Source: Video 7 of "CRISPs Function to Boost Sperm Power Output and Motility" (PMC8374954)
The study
The authors film mouse sperm with their heads stuck to a glass slide and their tails free to beat, trace the tail in every frame, and compare sperm from wild type mice and mice lacking CRISP1, CRISP2, CRISP4, or both CRISP1 and CRISP4. CRISPs are cysteine-rich secretory proteins; sperm meet CRISP4 while maturing in the epididymis.

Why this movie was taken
It is the representative example of a sperm from a Crisp4 knockout mouse, to set beside wild type and other knockouts. Single panel, dark-field, 20x objective; there is no fluorescent marker, and brightness is scattered light. Sperm came from the cauda epididymis and were imaged within 10–15 min at 25°C in low-viscosity medium. Recording was at about 400 frames per second; the file has 1000 frames, only about 494 distinct, so its exact timing is unsure. No clock or scale bar; mouse sperm are about 110 µm long (mid-piece 24, principal piece 80, end piece about 6 µm).

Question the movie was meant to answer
How does the tail of a sperm lacking CRISP4 beat, in shape, extent and rhythm, along its length?

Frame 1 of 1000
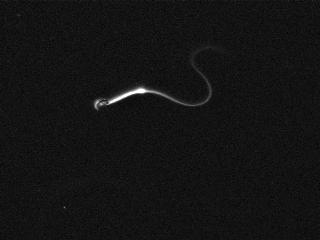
This is one mouse sperm, a cell built to turn ATP into a travelling bend. Its hooked head is stuck to the glass, so axonemal forces that would normally propel it instead swing the tail about an anchor. The mid-piece stands out because its mitochondrial sheath and thick outer dense fibres scatter strongly; the principal piece thins and dims toward a tip that may also lie out of focus. In sperm generally, dynein motors slide microtubule doublets, linkages convert sliding into bending, and alternating activity on opposite sides sends waves tipward. CRISP4 normally joins the sperm in the epididymis, and CRISPs can modulate ion channels, so its loss might alter the ionic signals that tune dynein. The movie tests whether shape, extent or rhythm changes.

The tail is caught in a multi-bend shape: a shallow curve around the end of the mid-piece, a deep opposite bend in the principal piece, then a reversed bend near the tip. Without CRISP4, this cell has still built a tail that can hold alternating bends, strongest where it is thinner and presumably more flexible. The swelling at the distal mid-piece is probably a retained cytoplasmic droplet. One frame cannot show beat frequency, wave direction or any defect.

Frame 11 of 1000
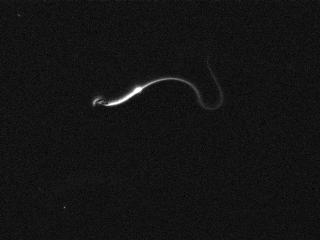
The axoneme is passing bends from the mid-piece toward the tip, so this CRISP4-deficient sperm propagates a wave and does not merely flex. The shallow bend at the mid-piece–principal piece junction moves into the principal piece, broadening into a deep arch. Ahead of it, the opposite bend travels distally and tightens into a narrow hairpin, while the old tip bend runs off the end, leaving the visible distal tail nearly straight. Scaled against a 24 µm mid-piece, the arch advances very roughly 15–20 µm.

Behind them, the mid-piece curves the opposite way, starting the next bend near the neck. Dyneins on the opposing side have probably become dominant there, working against stiff dense fibres and mitochondria, which would explain why curvature stays low until the bend reaches the thinner tail. The head rocks slightly, so its attachment yields to the reaction force. This is only part of a cycle; frequency and left–right symmetry remain open.

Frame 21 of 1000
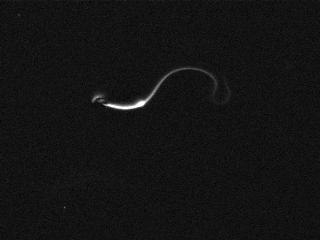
The axoneme has turned the new bend at the neck into a full mid-piece curve that now reaches into the start of the principal piece. The mid-piece swings down about the anchored neck as its bend deepens, with the sharpest turn developing just past the droplet-like swelling, where the mitochondrial sheath ends and stiffness probably drops. The stiff mid-piece therefore does bend, only far more gently than the thinner tail.

Ahead of it, the opposite-facing arch moves about 18 µm tipward along the tail, so bend initiation and propagation run together. The distal hairpin also advances, its limbs drawing closer as less tail remains beyond it; foreshortening may exaggerate this as the faint tip probably leaves focus. The mid-piece curve and hairpin bend in the same sense, so one wave spans most of the tail. The proximal tail now curves opposite to its starting shape, consistent with dynein dominance having switched sides without CRISP4. A complete cycle is still needed to judge rhythm or symmetry.

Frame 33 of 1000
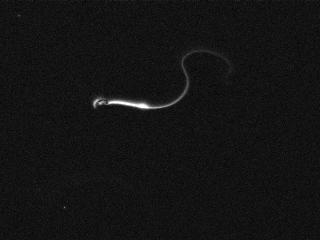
The axoneme starts its next half-cycle: the mid-piece loses its curve from the neck outward, straightens, then takes on a slight opposite bend beside the head. This is probably dynein dominance switching back to the other side, and the head turns on its anchor as the reaction force reverses.

The bend released from the mid-piece moves about 25–30 µm along the tail into the principal piece and grows, turning the tail through more than a right angle so that the segment beyond it leans back toward the head. Bend growth beyond the stiff mid-piece implies that doublet sliding continues locally, helped by thinner dense fibres. The head-facing edge of the arch ahead advances by the same distance and tightens, while the hairpin opens and runs off the faint tip.

The tail now approaches the alternating shape described at the start, so one beat probably lasts slightly longer than this stretch of movie. The file's uncertain frame rate prevents a secure frequency, but CRISP4 loss has not stopped this sperm from reversing and renewing its wave.

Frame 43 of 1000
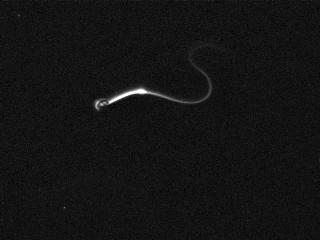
The axoneme completes the mid-piece reversal that had just begun, and the tail returns to about the shape described at the start. The new bend appears next to the neck, spreads along the mid-piece and now peaks at the droplet-like swelling, while the part nearest the neck is already straightening. As it builds, the mid-piece swings about the anchored neck and the head turns slightly, so part of the dynein-generated force goes into rocking the anchor.

Ahead of it, the opposite bend moves roughly 15–20 µm along the principal piece and deepens to nearly a U-turn, supporting continued sliding beyond the mid-piece. The distal arch moves on as the faint tip probably leaves focus.

One beat therefore takes about 42 movie frames: near 9.5 Hz if the file runs at 400 frames per second. That may be too high, because films of other sperm from this study, with stated rates of 4.8–7.3 Hz, show 37–54 frames per beat; on that scale this sperm beats at roughly 6–8 Hz. One cycle shows that this sperm without CRISP4 can repeat its wave, but not how steady its rhythm is.

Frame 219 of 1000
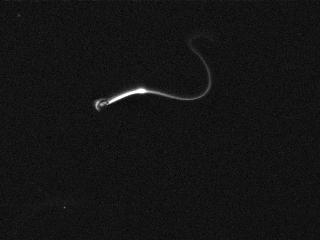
The axoneme keeps generating the same waveform: four beats later, the mid-piece again peaks at the droplet-like swelling, with the deep opposite bend ahead of it. Those beats average 44 movie frames but are uneven. The mid-piece alternates shallower and deeper curves toward the side of the distal hairpin; beats with the shallow curve last about 40–42 frames, and those with the deep one 46–48, because the axoneme lingers before switching back. Dynein switching probably waits on how far the mid-piece has bent. After the last deep curve, the principal-piece bend is about 15% more open than it was at the same phase before, so bend size varies too. The sperm without CRISP4 shows no sign of fatigue.

The beat is lopsided. The mid-piece curves nearly twice as tightly toward the hairpin side as toward the other, although its swings each way take about 22 frames on average. Dynein drive or passive resistance probably differs between the two sides, and the anchored head could contribute. Uneven beating is common in mouse sperm, Crisp2 wild type and mutant alike (PMC8159377), and a Crisp4 wild type sperm filmed for this study is lopsided in similar proportion, so CRISP4 loss need not be the cause.

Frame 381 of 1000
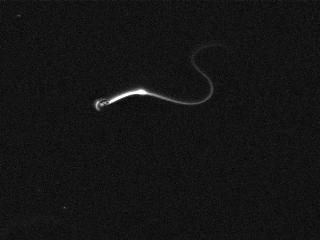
The axoneme keeps renewing the same wave, with no visible fatigue or stiffening. After four more beats, the mid-piece again peaks at the droplet-like swelling, with the deep opposite bend ahead of it. Those beats average about 40 movie frames, range from 38 to 44, and are less clearly alternating than before. Near frame 272 the whole tail jumps about a quarter of a beat and then nearly holds for some 12 frames, with identical images among them; the wave resumes about where it would have been. Images were therefore probably lost and filled in, and the sperm did not pause.

The mid-piece still bends more tightly toward the hairpin side, now about one and a half times as tightly, with swings of about 20 frames each way in the latest beat. The principal piece shows the same bias on a larger scale: it tightens one bend into a narrow hairpin but keeps the opposite one a broad arch until it nears the tip, so the distal tail stays mostly to one side of the head. This sperm probably adds a steady curvature to its wave, through unequal dynein activity or a built-in bend, though the tilt of the stuck head could contribute. Nothing here assigns that bias to CRISP4 loss.

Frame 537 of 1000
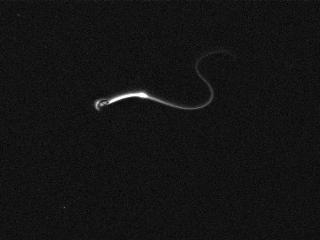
The axoneme keeps the same wave running for about four more beats, still averaging roughly 39 movie frames, so the cell shows no sign of exhausting its ATP or losing its grip on the glass. The lopsidedness also persists: the principal piece again tightens one bend into a hairpin and carries the opposite one as a broad arch.

The rhythm is steadier than the proximal bend. In the previous beat, at nearly the same phase, the mid-piece made only a shallow arch, then straightened and bent the other way; in the current beat it arches about as deeply as it did four beats ago, while the principal-piece wave looks nearly unchanged. Repeated frames can distort timing but not this curvature, although tilting of the mid-piece out of the focal plane could. Bend initiation near the neck probably varies, perhaps with dynein recruitment or anchor give, while sliding farther out restores bend size. Whether CRISP4 loss increases such variation needs many beats and wild type sperm.

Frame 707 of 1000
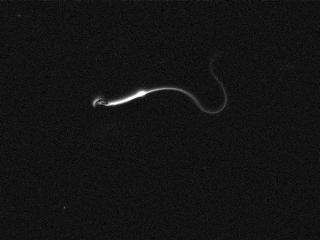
The axoneme keeps the same beat going for just over four more cycles, averaging roughly 40–41 movie frames, so rhythm and wave travel hold without CRISP4. The latest beat closes to nearly the same shape along the whole tail in about 38 frames. Its principal piece still narrows one bend into a hairpin that travels to the faint tip, behind a broader opposite arch.

The shallow mid-piece arch recurs: in all four beats the bend away from the hairpin side stays below its depth at the start of this stretch, and in the latest it reaches only about 60% of it, whereas the bend toward the hairpin side is undiminished. This supports beat-to-beat variation, mainly on the weaker side. Opposing dyneins probably barely overcome the steady curvature there, although a tilt out of focus could flatten it too.

The head still rocks with each swing, over about the same range, but the mid-piece no longer returns to the same average position. It leaves the neck about 5° farther from the side of the hairpin's open end. The joint at the neck, or the anchor, has probably yielded slightly.

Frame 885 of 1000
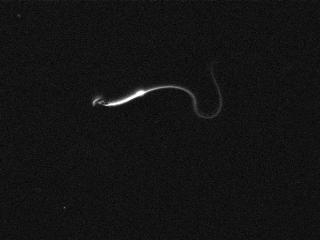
The axoneme keeps its wave running for four more beats, averaging roughly 44 movie frames, but they are strikingly unequal: 50, 46, 36 and 44. The longest begins with one of the deepest mid-piece curves toward the hairpin side, and the tail advances slowly while that curve is held, before the wave moves on at its usual pace. The images differ throughout the slow stretch, so the delay probably belongs to the sperm: dyneins seem to switch back later when the mid-piece bends further. Nothing points to energy failure, since a short beat follows. The mid-piece still reverses in every beat, with a shallower arch the other way.

The principal piece varies too. With the beat at the same phase as one cycle before, the hairpin now lies closer behind the head and its limbs stand steeper, forming a rounder U, while the arch before it is about half as tight again. Dynein-driven sliding beyond the mid-piece probably fluctuates from beat to beat, though rolling of the tail out of the focal plane would also alter its projected curvature. The lopsided wave persists; whether this variability exceeds wild type cannot be told here.

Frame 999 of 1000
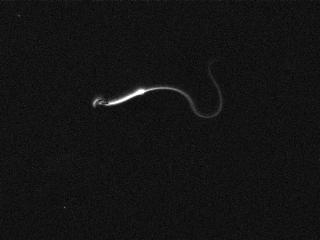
The axoneme keeps sending alternating bends tipward to the end of the movie, with no visible decline. Two beats after the previous frame, the tail regains a similar phase, at roughly 41 movie frames per beat, with a more open arch and the hairpin again farther from the head. The mid-piece then curves toward the hairpin side, its bend passes the droplet-like swelling and deepens in the principal piece, and the opposite arch runs to the tip ahead of it.

Near frame 992 the whole tail jumps more than a third of a beat at once, and the following images are identical before the tail barely moves in the last one. A reversal that otherwise takes about twenty frames cannot be a dynein burst when the entire wave shifts together and then freezes. The recording probably lost images here, so the last beat says nothing about the sperm's speed.

This sperm without CRISP4 thus sustains a lopsided wave, gentle in the mid-piece and tightly bent farther out. Whether CRISP4 loss changes bend size or rhythm requires comparison with wild type.

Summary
Dyneins in this CRISP4-deficient sperm's axoneme continuously generate alternating bends near the neck and pass them toward the tip. Because the head is stuck, some of the force rocks it on its anchor. The stiff mid-piece bends gently; the principal piece deepens each bend, tightening one side into a hairpin and leaving the other a broad arch. Frames 1–43 show one full cycle. The whole movie holds about 24 beats averaging 41 movie frames, with no sustained loss of swing. That is about 9.7 Hz if the file runs at 400 frames per second. Other films from this study, compared with their stated rates of 4.8–7.3 Hz, suggest 250–320 file frames per second and so roughly 6–8 Hz. Almost all sampled frames are distinct, so a doubled rate is unlikely.

Beats vary from 36 to 50 frames, so the rhythm is only moderately even. The tail jumps and then freezes near frames 272 and 992; identical images there show recording or file faults, not dynein bursts.

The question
The movie partly answers it. Shape is clear: a lopsided, tipward wave with a shallow mid-piece bend and much stronger principal-piece bends (frames 1, 33, 219, 707, 999). The mid-piece bends about 1.7 times as tightly toward the hairpin side as the other way. Extent is approximate: scaled to a 24 µm mid-piece, the distal mid-piece swings roughly 10–15 µm from side to side, and the principal piece sweeps about 35 µm some 70 µm from the neck. The faint, probably out-of-focus tip hides end-piece behaviour. Rhythm is sustained to the end but varies between beats. Beside the study's Crisp4 wild type example, this mid-piece turns through only about half the angle (about 64° against 128° between extremes) and beats slightly more slowly (41 against 38 file frames), while the lopsidedness is similar. One sperm of each kind cannot show that CRISP4 loss is responsible; that needs traced tails from many sperm.

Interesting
Deeper bends take longer. Beats in which the mid-piece curves farther toward the hairpin side last longer (correlation about 0.8 over 21 beats). Through about frame 260, deep and shallow beats alternate, lasting about 47 and 40 frames; long beats recur near frames 705–800. Dyneins may switch sides at a variable bend threshold, as curvature-controlled models propose (PMC10063217). I am fairly sure of the pattern, unsure of the cause. Correlate bend size with duration in time-stamped recordings of many sperm.

The mid-piece's swing shifts by about 3 µm toward the hairpin side's outer face, and its average angle at the neck changes by about 10°, mostly before frame 150 and around frames 550–650. Its average curvature does not grow and the head rocks over nearly the same range, so slight yielding at the neck or anchor is likelier than growing steady curvature. I am fairly sure of the shift, unsure of the cause. Track head angle separately from tail curvature at higher magnification.

The swelling at the distal mid-piece is probably a retained cytoplasmic droplet. Droplets move from neck to annulus in the epididymis, and how many stay on cauda sperm is debated (PMC4554921). The wild type example shows no swelling, so a droplet adding stiffness or drag is a rival to CRISP4 loss for the gentler mid-piece bend. I am moderately sure of its identity, unsure of its effect. Confirm it by phase contrast or electron microscopy, then compare sperm with and without droplets in both genotypes.

